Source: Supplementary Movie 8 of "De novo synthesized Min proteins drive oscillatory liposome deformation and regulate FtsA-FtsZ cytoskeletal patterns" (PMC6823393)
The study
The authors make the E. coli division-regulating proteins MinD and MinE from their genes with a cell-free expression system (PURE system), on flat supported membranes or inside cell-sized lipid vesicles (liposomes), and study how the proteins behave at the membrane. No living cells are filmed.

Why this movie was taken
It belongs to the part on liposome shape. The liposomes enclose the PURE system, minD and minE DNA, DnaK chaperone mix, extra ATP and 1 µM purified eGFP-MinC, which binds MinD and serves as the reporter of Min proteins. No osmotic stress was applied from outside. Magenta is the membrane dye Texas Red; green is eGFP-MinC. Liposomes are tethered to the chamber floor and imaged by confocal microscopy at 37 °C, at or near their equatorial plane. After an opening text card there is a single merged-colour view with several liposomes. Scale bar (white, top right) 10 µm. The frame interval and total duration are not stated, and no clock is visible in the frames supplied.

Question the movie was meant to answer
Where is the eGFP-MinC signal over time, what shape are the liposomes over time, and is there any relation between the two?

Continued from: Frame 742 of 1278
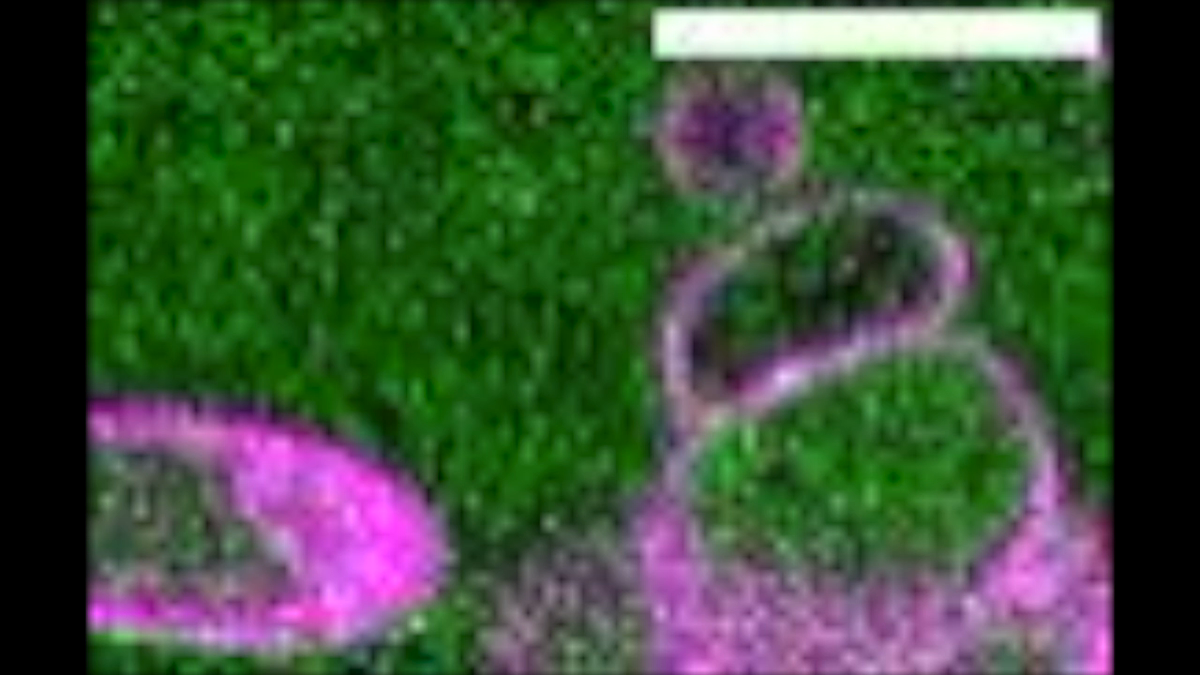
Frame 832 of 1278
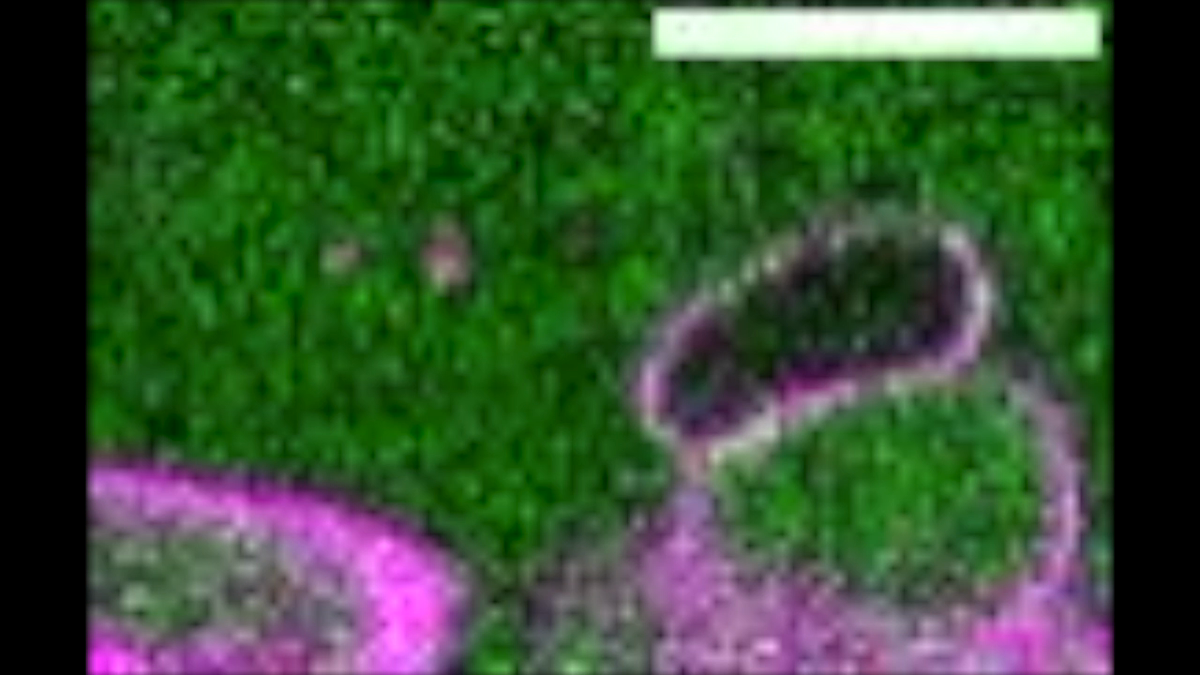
The smaller liposome completes another release and then reloads Min on its membrane. eGFP-MinC keeps returning to the lumen while the vesicle is still a broad cap, about 7 by 4 µm, and with the lumen filled it rounds to about 6 µm and the rim loses its pale coat. The lumen may be dimming slightly while the vesicle is still round. Then, in less time than release and rounding took, it darkens, the rim pales all round and the vesicle flattens. Cooperative MinD recruitment could explain such abrupt loading. The lumen now loses only about half of its eGFP-MinC, compared with two thirds or more in the first cycles, so less MinC–MinD seems to be drawn to the membrane.

With the lumen dark, the vesicle still stretches to about 8 by 3.5 µm, its outer flank nearly straight, again suggesting slack membrane and full elongation despite the weaker pulse. The contact is narrower when the vesicle is round and wider when Min is bound, so adhesion probably turns spare area into spreading. The neighbour stays filled but still shifts, so its mechanics may contribute.

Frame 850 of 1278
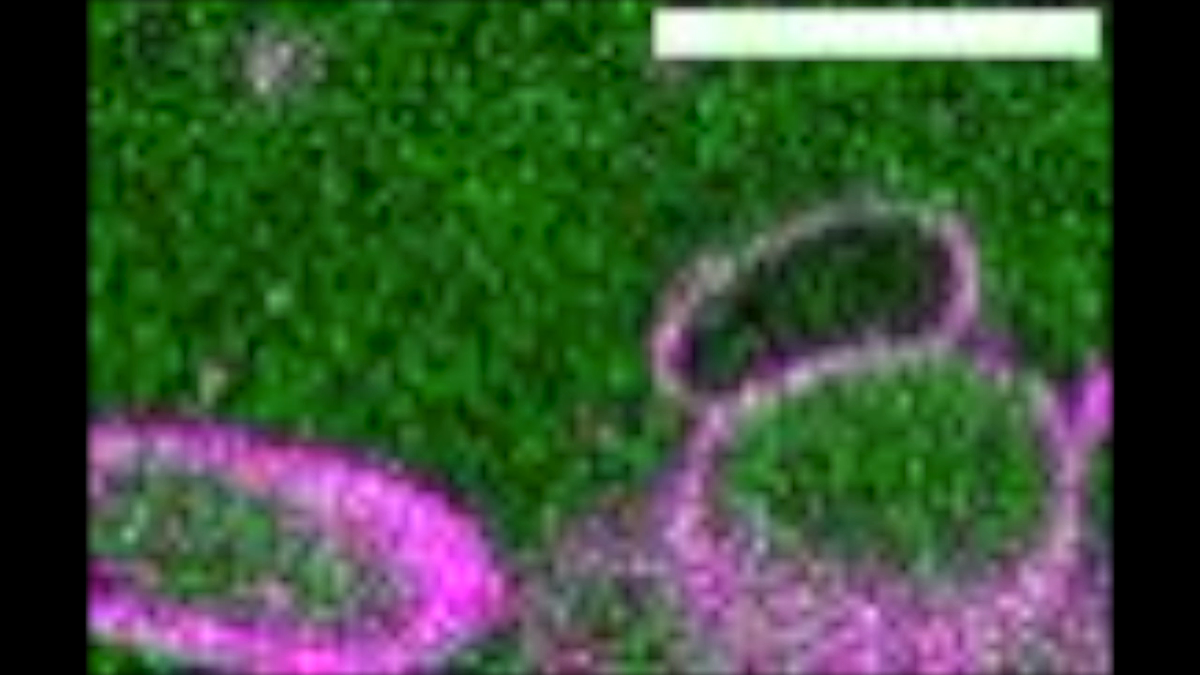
The smaller liposome stays elongated with most of its releasable MinC–MinD still on the membrane, but slow release has probably begun. Its lumen stays darker than its neighbour's and the rim stays pale all round, yet the mid-lumen signal has crept up by about a tenth of the neighbour's level, as early MinE-stimulated detachment would produce.

The shape is less steady than the binding. The vesicle shortens from its most stretched form, looks briefly plumper, then flattens again to about 7.5 by 3.5 µm, with a shallow dent in its outer face near the end that curls around the neighbour. Such fluctuation while little changes in the lumen is what a slack, low-tension membrane would allow, and it means that small changes in length alone are not a reliable sign of release.

The neighbour shifts and its contact face varies a little, again with its lumen filled, so contact mechanics may account for part of this reshaping. Slight movement of the vesicle relative to the focal plane could add to it.

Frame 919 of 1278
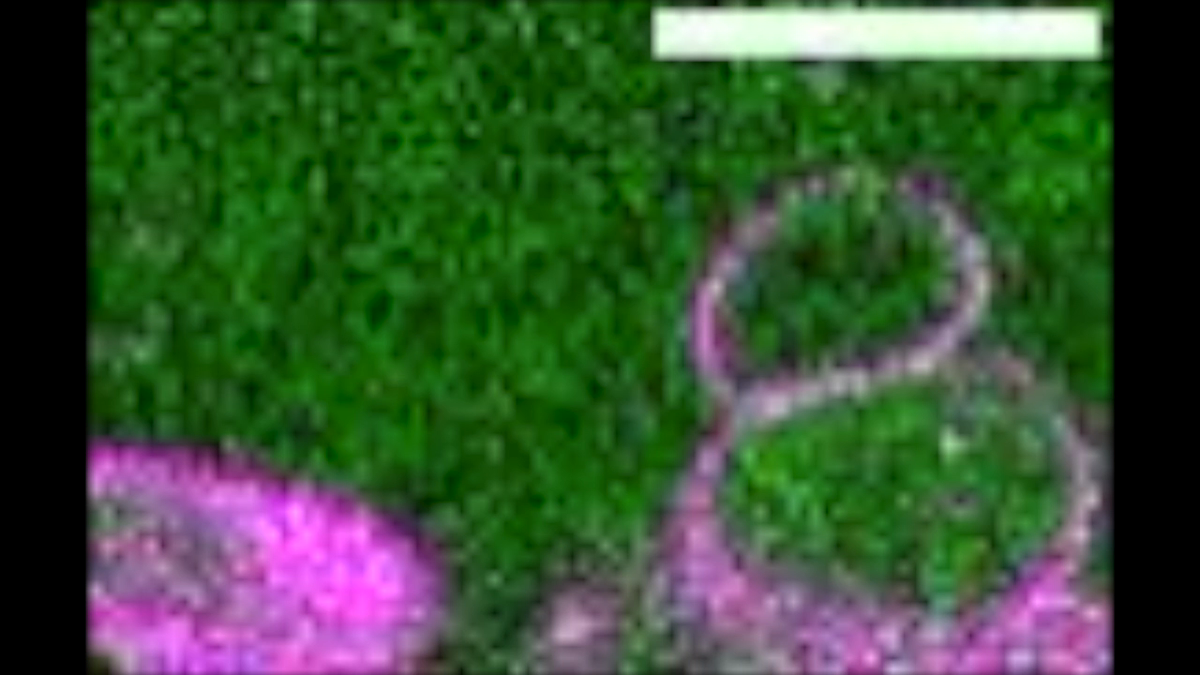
The smaller liposome completes its slow Min release, rounds up, and is now probably loading Min again. At first the lumen is only slightly refilled and the vesicle flat. eGFP-MinC then returns faster while the vesicle is still a broad, tilted cap, and as filling continues it shortens and grows taller until it is round except at a narrowed contact, about 6 µm wide. This repeats the order seen before, with MinE-stimulated detachment probably coming first and recovery of membrane tension following.

Now the lumen is dimming and the rim looks paler, yet the vesicle is only mildly flattened, about 6.5 by 4.5 µm, as expected for the first step of loading. The round, filled phase lasts about a fifth of the cycle, much less than binding and gradual release together.

The shared wall, which bulged into the small vesicle, bows slightly into the neighbour as the small vesicle rounds. The neighbour's lumen is still filled, again fitting passive yielding. The lipid-rich body's section also changes, so slight focal drift may affect the measured dimensions, but not readily the lumen cycle.

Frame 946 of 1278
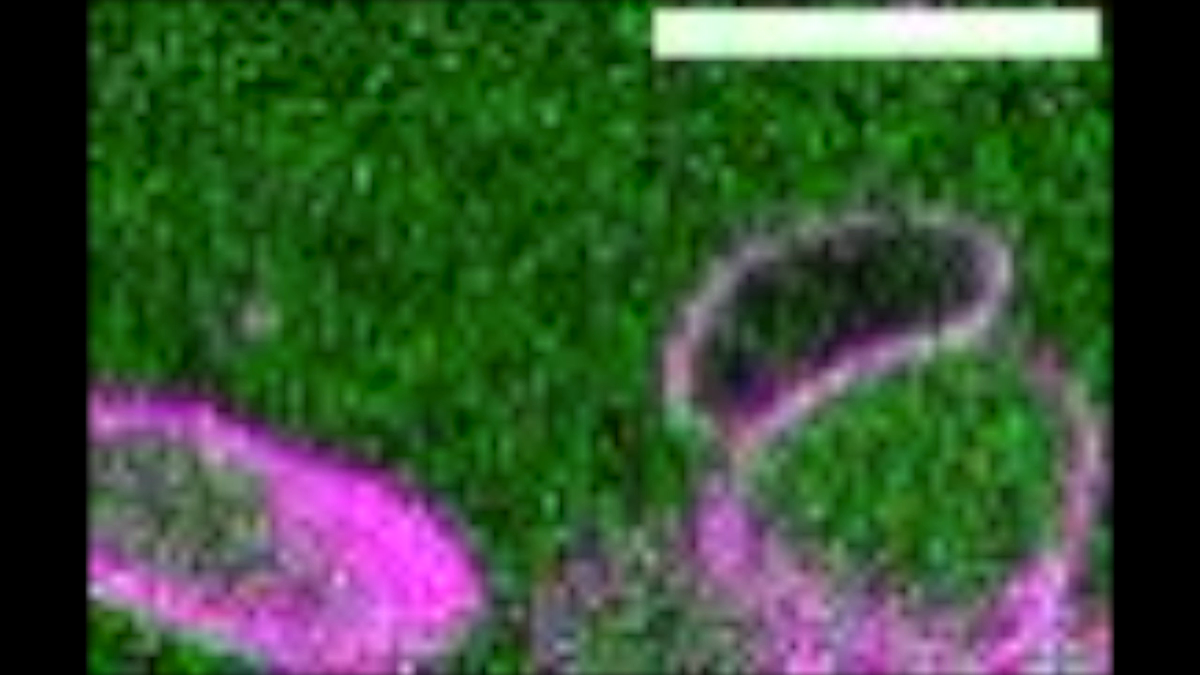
The smaller liposome completes the Min loading that was beginning and stays in the bound state, confirming that the earlier dimming was real binding. About half of the lumen's eGFP-MinC moves away quickly and the rim pales around the vesicle. It is already a flattened cap by then, about 7.3 by 3.9 µm, so most of the shape change keeps close pace with binding, and only the later stretching to about 8 by 3.5 µm clearly trails it.

The outer face gives the best sign yet of slack membrane. With the lumen dark, it becomes dented and irregular, almost wavy, then smooths into an arch as the vesicle bends around its neighbour. A tense membrane would suppress such undulations, so bound MinD has probably lowered tension or freed area, although movement during scanning could exaggerate the jagged outline.

The neighbour keeps its filled lumen while its shared wall bulges into the small vesicle, consistent with a firmer, passive partner. No release is evident yet.

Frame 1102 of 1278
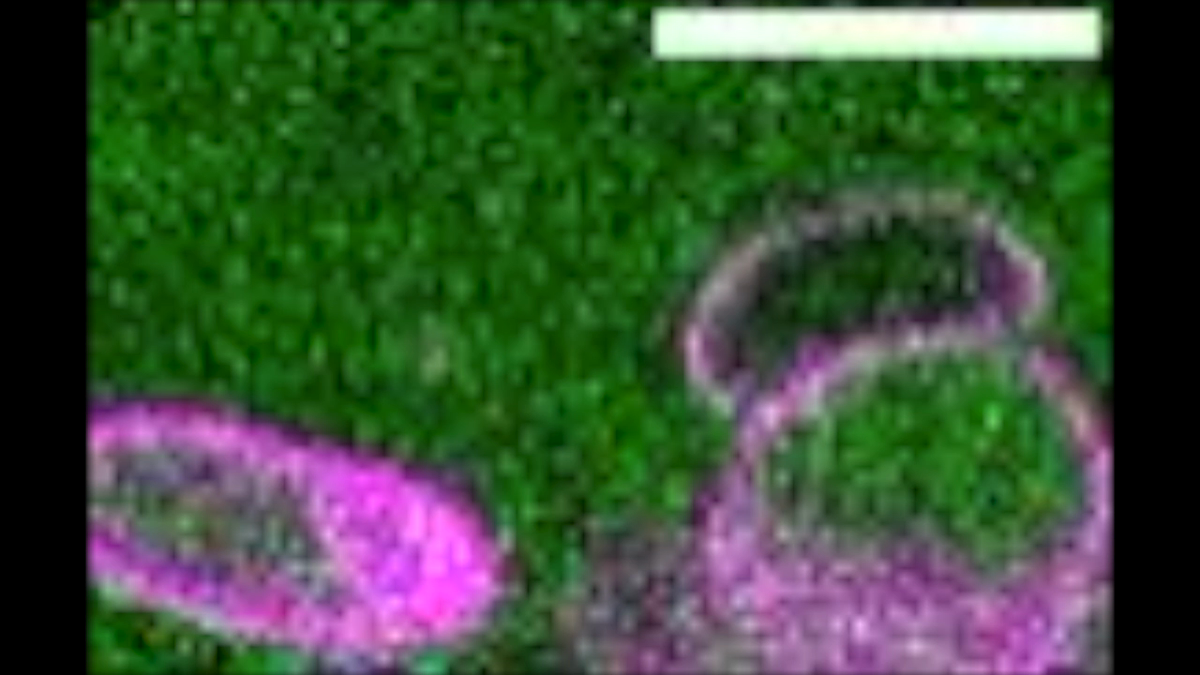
The smaller liposome goes through another complete Min cycle and ends elongated again, but the pulse is weakening. Release is a long ramp: while its lumen is only partly refilled, the vesicle shortens into a box-like slab about 7 by 3.8 µm. eGFP-MinC then fills the lumen and the vesicle becomes a dome about 6.5 by 5 µm, round except at the contact. It stays filled only briefly before MinC–MinD binds again, the whole rim pales, and the vesicle stretches and bends into a bean about 8 by 3.5 µm.

This loading takes only about 40% of the lumen signal, against 65–70% in the first cycles, and the rim brightens less, while the cycle has slowed by about half. The elongation is nevertheless as large as before. Shape therefore seems limited by spare area or contact once enough MinD is bound, not by the amount of MinD. Falling ATP or a changed MinE:MinD ratio could weaken the pulse. The repeated, reversible change suggests that the vesicle stores and reuses its spare area rather than shedding membrane or leaking volume.

The filled neighbour's wall had flattened as the lumen refilled and bulges again now, fitting the earlier contact mechanics.

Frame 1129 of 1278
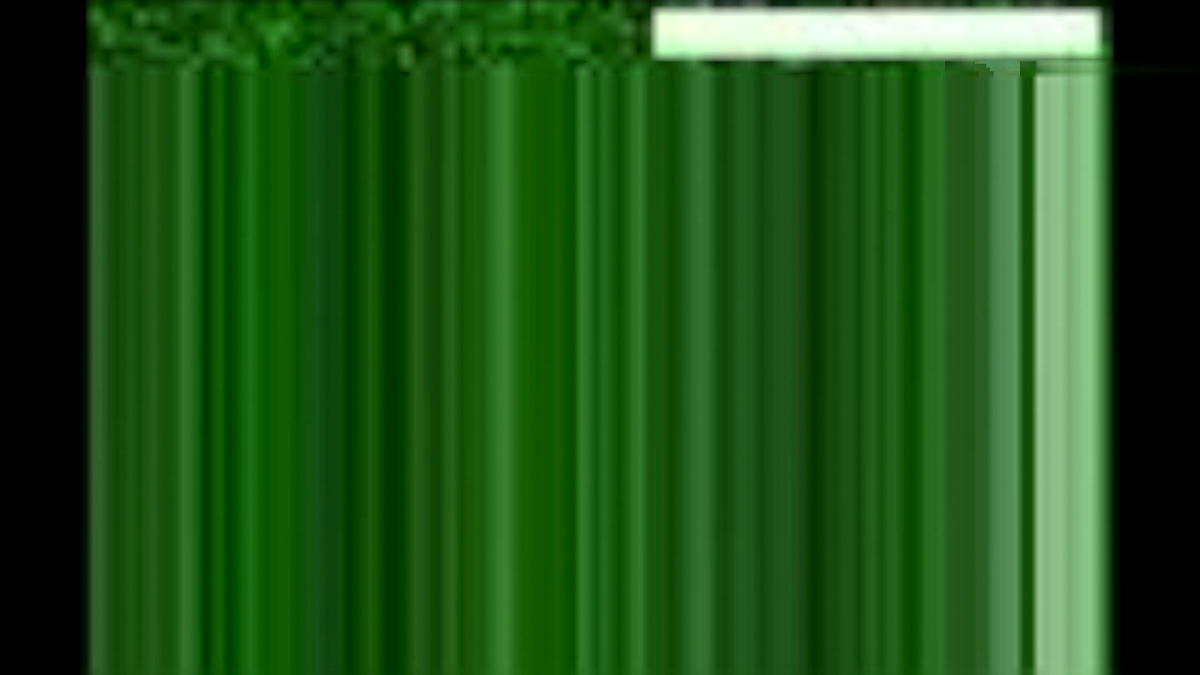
The smaller liposome stays elongated for as long as it can be read, while slow release has probably begun. Its lumen remains darker than its neighbour's and its rim stays pale all round, so much MinC–MinD is still on the membrane, but the lumen signal creeps up in the last clean views, to about 60% of the neighbour's level. MinE-stimulated detachment would produce this.

The vesicle changes shape while bound, as in earlier bound phases. It loses its bean-like bend and becomes a tilted slab, still about 8 by 3.5 µm, with its outer face briefly almost straight. Such reshaping with little lumen change again fits slack membrane. The neighbour, still filled, broadens and its shared wall flattens somewhat, so contact mechanics or slight focal drift probably contribute.

Video decoding errors then disturb the picture, although the vesicle is still recognisably long just before the loss. The present frame is fully corrupted and says nothing about binding or shape; the vesicle's current state is unknown.

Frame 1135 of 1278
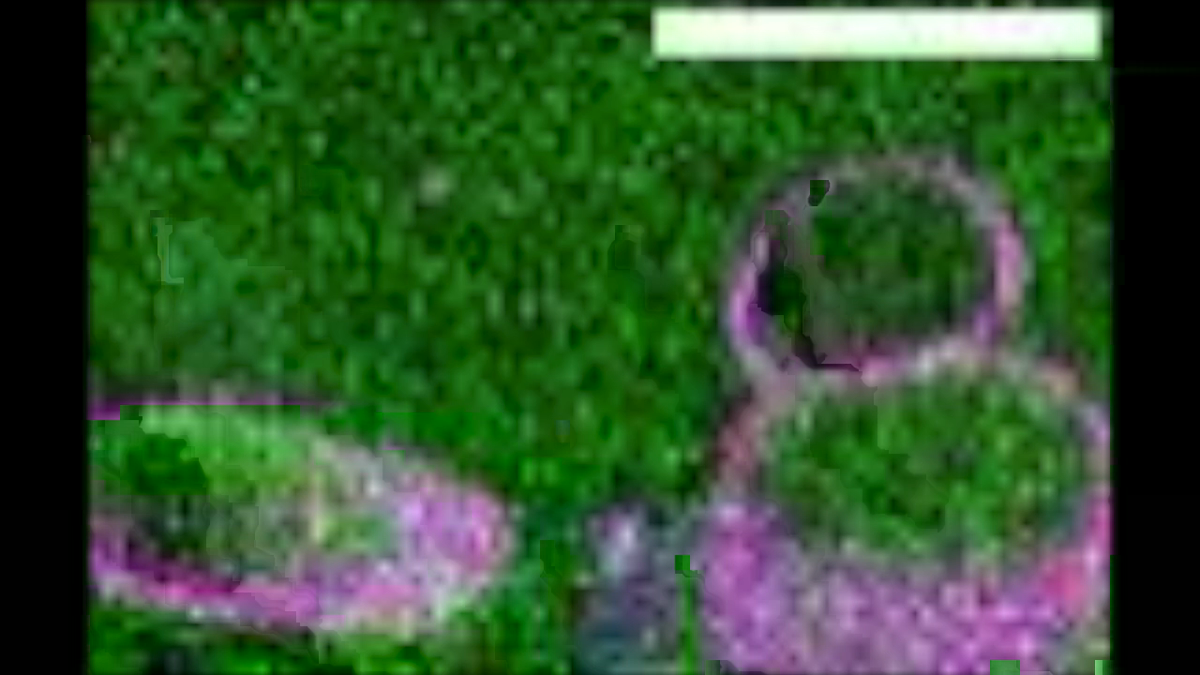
The smaller liposome has left its elongated state with release well under way. In the first readable view after the corrupted stretch it is a rounded dome about 6.5 by 4.8 µm, compared with the 8 by 3.5 µm slab before. eGFP-MinC signal lies mid-lumen, and the rim's flanks show more Texas Red, as expected if MinE-stimulated hydrolysis has freed MinC–MinD and the membrane has regained tension.

The lumen is still dimmer than its neighbour's, so release is probably incomplete. A hidden filled phase followed by rebinding is unlikely: the corrupted stretch is much shorter than the filled phases of earlier cycles, and the vesicle was still long just before it. Rounding was therefore quick, but the exact order of release and rounding cannot be read here. Leftover decoding patches also distort part of the lumen, so its brightness is unreliable.

The neighbour keeps its filled lumen, and the shared wall still bows slightly into the small vesicle, so rounding does not require that wall to flatten fully.

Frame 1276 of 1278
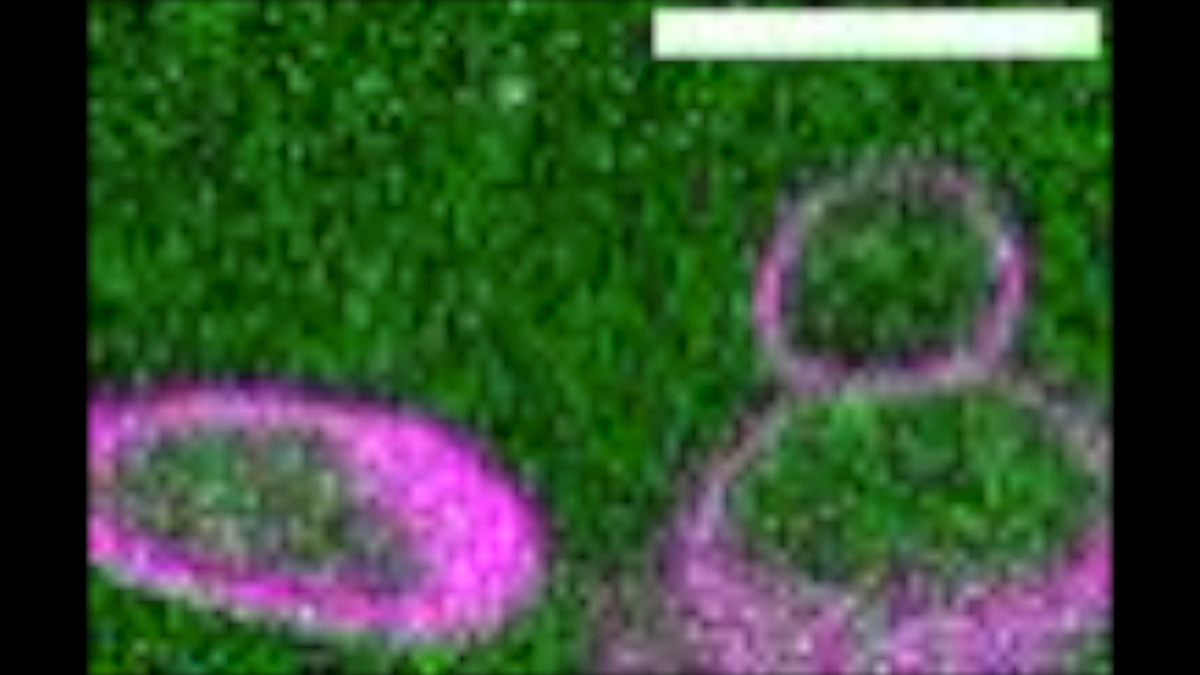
The smaller liposome finishes release, completes one more weak Min pulse and ends the movie round again. The lumen continues to fill after the dome, which was unfinished release rather than rebinding. MinC–MinD then loads quickly and the whole rim pales, but the lumen loses only a little over a third of its signal, the shallowest pulse of the movie. Even so, the vesicle flattens to about 8.5 by 3.5 µm around its bulging neighbour. Refilling is again slow. The vesicle shortens, becomes a tilted dome, and is now about 6 by 5 µm, with the lumen near its late filled level and Texas Red clearer on its flanks. In this cycle rounding keeps pace with release, whereas in the early cycles it clearly came after most of the refilling.

Across the movie, eGFP-MinC in the lumen goes with a rounded vesicle and MinC–MinD on the membrane with a flattened, elongated one, repeatedly and reversibly. Binding probably drives this by altering membrane area or tension, with contact setting the direction of spreading. The pulse grew slower and shallower but the elongation did not shrink. There is no Min-free control here.

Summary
PURE system inside liposomes makes MinD and MinE, and eGFP-MinC reports MinD. From other work, ATP-bound MinD binds membrane cooperatively, and MinE stimulates hydrolysis and releases it. No clock is shown, so times are frame numbers. At frame 37 the smaller liposome was round, about 6 µm across, with a filled lumen. MinC–MinD then loaded onto its membrane eleven times, near frames 75, 160, 251, 350, 451, 555, 677, 795, 921, 1052 and 1174. Each loading took an image or two and the vesicle flattened to about 8 by 3.5 µm; release was a slower ramp, and the vesicle rounded again. The movie ends (1276) with the vesicle round, about 6 by 5 µm, and refilled.

The pulse changed over the movie. The interval between loadings grew from about 85 to 125 frames, mainly because the bound and release phase lengthened, while the filled phase stayed near 30 frames. The share of lumen eGFP-MinC lost at loading fell from 65–70% to below 40%, and the rim brightened less. The neighbour's lumen and the outside faded by only about 6%, so bleaching does not explain this. Elongation stayed as large throughout. The neighbour's lumen stayed filled while its shape changed, probably partly through contact. Bound MinD probably lowers tension or changes membrane area or curvature.

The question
EGFP-MinC alternates between the lumen and the whole rim of the smaller liposome, without a lasting polar cap. Lumen-filled phases go with a round vesicle, and dark-lumen, pale-rim phases with an elongated one (lumen level against aspect ratio, r about −0.8). Frames 361, 694 and 946 show the bound, elongated state; frames 37, 424 and 910 show the filled, round state. Flattening starts within an image of loading. In the early cycles rounding came only after about three quarters or more of the refilling; in the last three, the two went together. The movie answers location, shape and their correlation clearly, but for one liposome. It answers causation only partly: there is no Min-free control, and the neighbour's contact and focal drift intrude. Corrupted frames around 1129 hide only a short step of one release.

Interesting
1. Elongation does not scale with the Min pulse. Binding became much shallower, yet the maximum aspect ratio stayed near 2.3, as if spare area or the contact sets the limit once enough MinD is bound. In companion movies of the paper, a pulsing liposome about 10 µm across and a MinD-only liposome stay circular while bound, so binding alone may not suffice without spare area. Elsewhere, bound MinD lengthened free membrane tubes by up to 20% and Min oscillations promoted spreading by adhesion (PMC7986748). Moderate confidence. Test by setting tension and adhesion separately, by micropipette and with isolated liposomes.

2. The liposome may need hidden membrane. If it flattens into a disc, a 6 µm sphere becoming 8 by 3.3 µm keeps its volume but needs roughly 14% more area, beyond typical bilayer stretch. Inner folds or lipid drawn from the contact could supply it. Low confidence, because the third dimension is unseen. Test with fast 3D imaging.

3. The Min cycle is a sawtooth that slows and weakens: fast loading, gradual release. Cooperative recruitment could explain the asymmetry; falling ATP, ageing proteins or a shifting MinE:MinD ratio could explain the slowing. Moderate confidence in the pattern, low in the cause. Test by adding ATP late or varying the minE:minD DNA ratio with known frame intervals.

4. The neighbour never pulses, although its lumen holds steadily about 20% more eGFP-MinC signal than the outside, so it is probably not freely leaky. It could lack one of the genes, or enough MinD. Low confidence. Test with labelled DNA and an expression reporter.

